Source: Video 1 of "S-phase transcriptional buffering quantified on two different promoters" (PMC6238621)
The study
The authors measure transcription from one cyclin D1 (CCND1) gene, integrated as a single copy in human HEK293 cells and driven by either the CMV or the CCND1 promoter. They compare gene activity at different cell cycle stages, with and without trichostatin A (TSA), an inhibitor of histone deacetylases.

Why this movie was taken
It follows a single (not duplicated) CMV-driven gene in a living cell during TSA treatment. The gene carries 24 MS2 repeats; its mRNA is bound by transiently expressed MS2 coat protein fused to GFP (green), so transcribed mRNA on the active gene appears as a bright green dot. One panel, widefield fluorescence; the methods say 3D stacks were reduced to the best-focus plane at each time point, with bleaching correction. The printed clock gives minutes after TSA addition: 60 to 126 min, one frame every 3 min, 23 frames. No scale bar in the frames shown.

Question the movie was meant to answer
Does the signal at the gene's transcription site change over time in TSA, and if so, how and with what timing?

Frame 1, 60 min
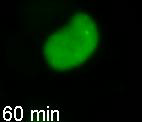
A single CMV-driven CCND1 gene is the unit at work here. RNA polymerase II molecules travel along it, each trailing a nascent transcript that MS2 coat protein-GFP, normally a dimer, binds once its MS2 hairpins are made. In the closely related single-copy line with the CCND1 promoter, those hairpins lie in the long 3'UTR [PMC5161448]; if the same holds here, the focus reports RNAs late in synthesis or waiting for 3' processing and release, not every polymerase on the gene. Its strength therefore depends on initiation, on elongation, and on how quickly finished RNA leaves. TSA blocks histone deacetylases, so acetylation should build up on chromatin, generally loosening it and favouring factor and polymerase access. The experiment asks whether this one gene then fires steadily, rises, or switches on and off.

An hour into TSA, the gene appears active but weakly so: one small focus, in one lobe of this indented interphase nucleus and somewhat nearer the convex outer side than the indented side, stands only slightly above the unbound coat protein filling the nucleoplasm. Coat protein is scarce in the cytoplasm, probably because the fusion carries a nuclear localization signal. The single dot fits one unreplicated copy, but a faint dot could also be a gene slightly out of focus, and without a pre-TSA frame its level cannot yet be credited to the drug.

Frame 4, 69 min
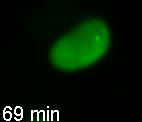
The gene keeps transcribing through these nine minutes, and its load of nascent RNA may be edging up. The focus is blurred and weak at 63 min, then compact and clearer at 66 and 69 min. At a single-copy HIV-1 reporter, RNA stays about five minutes, mostly for 3' processing [PMC8155019], so a persisting focus probably means that new polymerases keep initiating as finished RNAs leave. One or two extra polymerases could produce such a change, but so could the gene moving through the focal plane. The surrounding nucleoplasm also dims, by roughly a seventh, which exaggerates the contrast, so I would not yet call this a burst or a TSA response.

The nucleus shifts and its indentation becomes shallower, probably as the cytoskeleton pulls on it or the cell changes shape, but it is still indented. The gene travels with it and keeps its place within the same lobe, as expected for chromatin that is locally constrained. It remains a single focus, still consistent with one unreplicated copy.

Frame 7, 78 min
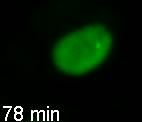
The gene stays on, but the number of nascent transcripts it holds probably fluctuates rather than climbs steadily. Coat protein signal at the gene peaks at 72 min, the strongest so far, then slips back through 75 min to close to its 69 min level by 78 min. A few polymerases initiating close together would give this shape: their RNAs add up on the gene, then the signal falls over several minutes as they finish and leave faster than new ones start. The nucleoplasm does not brighten and fade in step, so a change in free coat protein is an unlikely cause. Movement through focus could still produce a single-frame peak, so this is at most a small pulse, and it weakens the idea of a sustained rise under TSA.

The nucleus is still clearly indented at 72 min and rounds up by 78 min. The gene keeps its place in the same lobe, as one focus.

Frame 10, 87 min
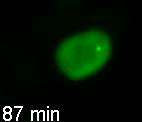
The gene stays active through these nine minutes, but its apparent RNA load moves up and down from frame to frame. Coat protein at the gene strengthens at 81 min, fades to a weak smear at 84 min, and by 87 min is again a compact, bright focus, while the nucleoplasm changes little. Polymerases starting in small, irregular groups could do this if finished RNAs leave within a few minutes, especially if the MS2 hairpins lie late in the gene, so that each RNA is visible only briefly. The blurred shape at 84 min also suits a gene slipping out of focus, although the nuclear border stays about as sharp, so I would not call it a shut-off. This flicker also makes the 72 min peak less convincing as a distinct pulse.

The 87 min focus only matches the 72 min peak, so it does not yet show a higher load under TSA. The nucleus shortens and rounds, perhaps by rotating or being reshaped by the cytoskeleton, yet the single gene keeps its place in the same part of the nucleus. The nuclear centre now looks clearly dimmer than the rim, which it did not at 60 to 72 min. A nucleolus excluding coat protein is possible, but its late appearance suggests that a different depth of the nucleus is now in view, or that the nucleus has turned or thinned.

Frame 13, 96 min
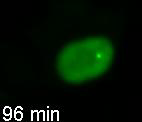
The gene now holds a larger load of nascent RNA and keeps it, which makes the 87 min rise look like the start of a more active period rather than another flicker. Coat protein at the gene stays compact, strengthens through 90 and 93 min to above the 72 min peak, and is about as strong at 96 min, with no fade between. At a single-copy HIV-1 reporter RNA stays about five minutes [PMC8155019]; if this gene is similar, most RNAs present at 87 min have left by 96 min, so polymerases are likely initiating faster than before. Slower release of finished RNA would look the same, and some human reporter transcripts linger up to ten minutes [PMC3019111]. The nucleoplasm dims slightly, so extra free coat protein is not the cause, and four sharp frames in a row make a passing focus shift less likely, though the gene could have settled into better focus.

Histone acetylation near the CMV promoter could be lengthening or strengthening its active periods, but a spontaneous burst in this single cell would fit too. The nucleus flattens and dents slightly again, while the gene remains one focus, lying deeper inside the nucleus than at the start, with no sign of duplication.

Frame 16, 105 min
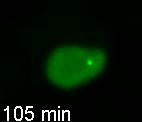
The gene sustains its more active period and probably adds to it: coat protein at the gene stays compact at 99 min, then looks fuller and brighter at 102 and 105 min, while the surrounding nucleoplasm does not brighten. The strong signal has now lasted about 18 minutes since 87 min. If each RNA leaves within a few minutes, one early convoy of polymerases could not sustain it, so repeated initiation is more likely, though slower release of finished RNA remains possible. This favours a prolonged active state over the early flicker. Acetylation building up under TSA could stabilize such a state, but a long spontaneous burst in one cell still fits.

The nucleus is deformed faster than the gene's output changes: a dent shows on one side at 102 min and on the opposite side, beside the gene, at 105 min, probably from cytoskeletal forces or nuclear rotation. The gene's strong signal persists through this reshaping, still as one focus.

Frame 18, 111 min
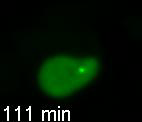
The gene holds its high load of nascent RNA but no longer adds to it. Coat protein at the gene stays compact and about as strong at 108 and 111 min as at 105 min, with at most a slight dip no larger than earlier flicker. The active period has now lasted about 24 minutes, so new initiation probably balances release of finished RNAs, giving a plateau. A limit set by promoter re-firing could cause this, with TSA-driven acetylation perhaps keeping the promoter open, but slow RNA release or a long spontaneous burst would look alike.

The nucleus relaxes into a smoother oval at 108 min, then shifts and dents more deeply beside the gene at 111 min, narrowing the lobe that holds it, probably under cytoskeletal force. The gene's output does not visibly follow this reshaping, and it remains one focus.

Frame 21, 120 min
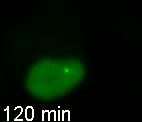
The gene now probably holds somewhat less nascent RNA, so release may be outpacing initiation for the moment. Coat protein at the gene is slightly weaker at 114 min and clearly dimmer at 117 and 120 min, about a quarter to a third below 111 min, while the nucleoplasm dims only about 6 percent, too little for bleaching or a loss of free coat protein to explain the fall. If initiation slows, polymerases already on the gene finish and their RNAs leave over several minutes, giving a gradual fall like this one. Faster RNA release would look the same. The focus stays compact, unlike the smear at 84 min, so defocus is a less likely cause, though not excluded.

The gene is still on, and holds about as much RNA as at 90 min and more than in the weak first frames, so this is a partial dip, not a shut-off. Two low frames cannot tell a pause between groups of polymerases from the end of the active period, and they say little about whether acetylation keeps the promoter open. The dent beside the gene persists to 117 min and becomes shallower by 120 min as the whole nucleus shifts; the gene remains one focus.

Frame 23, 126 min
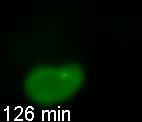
The gene is still producing RNA, but its load fluctuates. Coat protein at the gene rebounds at 123 min to a brighter, sharply compact focus, about a quarter stronger than at 120 min and back at its 114 min level. A new group of initiating polymerases after the 117 to 120 min dip could do this, though the gene coming into better focus may add to it. By 126 min only a faint, spread-out signal remains. Defocus of the gene probably explains much of this drop: the focus broadens by about half, and at a single-copy HIV-1 reporter transcripts still take about ten minutes to clear after initiation is blocked [PMC8155019], slower than a three-minute collapse. The nuclear border does not soften, however, and light summed over a wider area is still lower, so some RNA may really have left.

The movie ends with the gene on in every frame: weak and flickering until about 84 min, then mostly strong from 87 to 123 min, with dips. That pattern fits irregular initiation within a long permissive period under TSA. One cell without a pre-TSA record cannot show that the drug caused it. The gene remains a single focus beside the nuclear dent throughout this interval.

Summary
RNA polymerase II transcribes a single CMV-driven CCND1 gene, and MS2 coat protein-GFP binds the hairpins in each nascent RNA. The focus reports how many tagged RNAs the gene holds, set by initiation, elongation and release. TSA should raise histone acetylation and ease promoter access.

The gene is on, but weakly, at 60 min. Its RNA load flickers until 84 min, with small peaks at 72 and 81 min. From 87 min it holds more RNA, climbing to 93 min and again at 102 min, and stays high to about 111 min, roughly 2.5 times the light of the first four frames. At an HIV-1 reporter RNA stays about five minutes [PMC8155019], so this probably needs repeated initiation, though slower release would look alike. The load dips at 117–120 min, rebounds at 123 min and is faint at 126 min, where defocus probably explains much of the drop. The gene stays a single focus, consistent with one unreplicated copy but not proof of it: in a companion movie a duplicated gene looks like one dot before it resolves into two. The nucleus moves and changes shape meanwhile.

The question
Yes, the signal changes. It is weak and variable from 60 to 84 min after TSA addition, mostly stronger from 87 to 123 min, and low at the end. Compare 60 and 78 min with 102 and 111 min, then 126 min. The rise over about 40 min far exceeds the measurement scatter; single dips and rebounds (84, 117–120, 123 min) only modestly exceed it and may include focus changes. The surrounding coat protein dims throughout, so it cannot explain the rise. The 3 min interval blurs fast events. With one cell, no frames before 60 min and no untreated control, neither TSA's role nor regular timing can be established. The companion cells, with duplicated genes, differ in timing: one is already on at 13 min in TSA, another is faint at 30–40 min and strong from 50 min. Long activity does not need TSA: the same gene under its CCND1 promoter stayed on for 130 min on average, with or without Wnt [PMC5161448].

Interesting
1. The active period contains a dip (117–120 min) and a rebound. A long permissive state might contain shorter groups of initiation, as at a Sox2 promoter where bursts cluster [PMC13447087]. Confidence: low to moderate. Test: full 3D imaging every few seconds in many cells, with and without TSA, plus an initiation inhibitor to measure RNA release.

2. The gene starts somewhat nearer the convex outer side of its lobe, lies about midway across the nucleus at 99 min, and is beside the dent by 123 and 126 min, about twice as close to that side as to the opposite one. Nuclear rotation, a moving dent or chromatin movement could explain this. Confidence: moderate for the change, low for cause. Test: label the lamina and other loci; perturb actin or microtubules.

3. Nucleoplasmic coat protein falls steadily by about a third, despite bleaching correction, while the nuclear outline shrinks by about a tenth. A companion cell dims similarly over 110 min. Incomplete correction, focus, or export or loss of protein are possible. Confidence: high for the dimming, low for cause. Test: quantify whole-cell 3D signal beside a stable nuclear marker.

